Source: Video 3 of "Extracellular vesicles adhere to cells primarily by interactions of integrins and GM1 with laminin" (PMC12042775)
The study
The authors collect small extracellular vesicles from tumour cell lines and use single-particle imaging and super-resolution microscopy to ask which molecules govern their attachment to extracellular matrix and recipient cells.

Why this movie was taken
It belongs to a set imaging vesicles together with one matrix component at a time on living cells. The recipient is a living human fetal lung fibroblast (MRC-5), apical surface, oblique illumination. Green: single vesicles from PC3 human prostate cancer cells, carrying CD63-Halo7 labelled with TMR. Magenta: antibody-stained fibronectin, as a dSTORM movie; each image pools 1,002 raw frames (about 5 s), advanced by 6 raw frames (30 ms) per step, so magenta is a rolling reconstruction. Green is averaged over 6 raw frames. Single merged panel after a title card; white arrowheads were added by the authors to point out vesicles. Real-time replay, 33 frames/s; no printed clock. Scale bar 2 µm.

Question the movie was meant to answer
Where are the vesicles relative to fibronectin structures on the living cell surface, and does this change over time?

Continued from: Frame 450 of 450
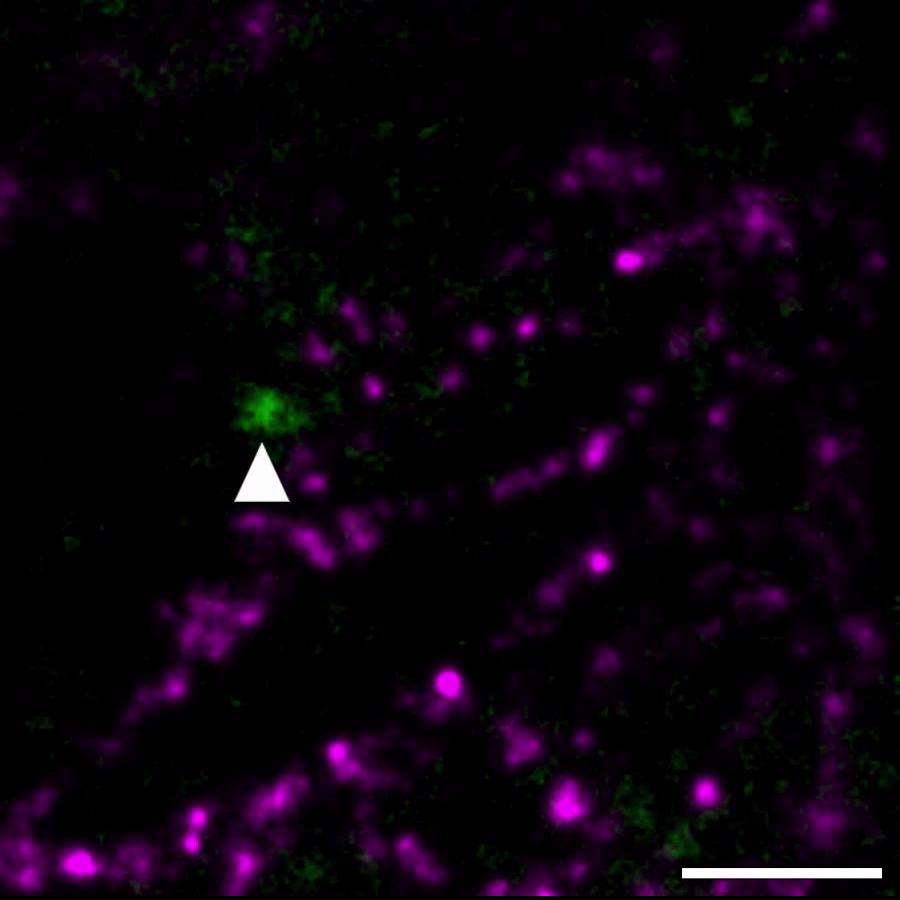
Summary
The fibroblast displays a fibronectin scaffold on its upper surface, and tumour vesicles either hold fixed sites there or pass over it. From the first cell view (4.6 s), three marked vesicles stay within roughly 0.1-0.15 µm of their sites while trackable, and their spread barely grows with time, which indicates tethering. Two lie clear of fibronectin; the third centres about 0.3 µm from a patch. A few fainter unmarked spots also hold their places, probably as weakly labelled vesicles.

Between about 6.6 and 9 s, at least two CD63-Halo7-TMR particles drift past. A very bright one slows near the surface at about 7.9-8.3 s, then fades to haze, probably by lifting out of focus. No lasting capture is seen.

The upper vesicle fades gradually and the one beside fibronectin fades in abrupt steps, but averaged images keep weak light at both sites to the end, so bleaching in place is likelier than release. The left vesicle holds for about 9 s, fixed relative to the fibronectin. The main fibrils and aggregates persist across non-overlapping data, so the scaffold is stable at this scale. Laminin or membrane receptors might provide the anchor, but neither is labelled.

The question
The movie answers this for a few vesicles. None of the marked vesicles is centred on detectable fibronectin, and that relationship does not visibly change over 9 s. The left vesicle is the best evidence: in frames 226, 261, 274 and 450 it keeps its site, about 0.6-0.9 µm from the nearest spots. The upper vesicle is also separate in frames 226-274. The third lies beside fibronectin, but its centre stays roughly 0.15-0.25 µm from the clear edge, farther than direct binding of a small vesicle would allow. The authors mark all three with the arrowheads that the companion laminin movie uses for vesicles lying alone; in that movie other vesicles overlap laminin and are marked differently. The bright particle's overlap in frame 261 is gone by 274 and does not show binding. Visible fibronectin therefore seems unnecessary for attachment, in line with work reporting that tumour vesicles bind laminin and hardly bind fibronectin [PMC13276562]. Sparse undetected fibronectin, the few vesicles and the 5 s pooling limit the conclusion.

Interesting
1. The bright particle slows near the cell without being retained (frames 261-274). Weak contacts or drag near the membrane could explain it, and it may be a cluster or large vesicle. I am confident of the passage, but not of the cause. Three-dimensional tracking over cells and inert coated glass, with sizing of the particles, would help.

2. Tethered vesicles flicker independently: the left one fades over about half a second and jumps back to full brightness near 9.2 s, and the one beside fibronectin switches between levels before fading to a weak trace. This could be the behaviour of a few dyes, or vesicles bobbing on a flexible tether. I am fairly sure of the recoveries and of the residual light, but unsure of motion in height. Astigmatic imaging with a second membrane dye, compared with glass-fixed vesicles, would separate these.

3. Small fibronectin spots differ between frames 226 and 450, which share no data, while large aggregates and fibrils persist. Small assemblies might be mobile or turning over, but the total fibronectin signal also falls by about a quarter, so bleaching, blinking and uneven sampling are likelier; confidence is low. Directly labelled fibronectin with a stable dye, imaged for minutes with and without integrin or actomyosin inhibition, would test this.

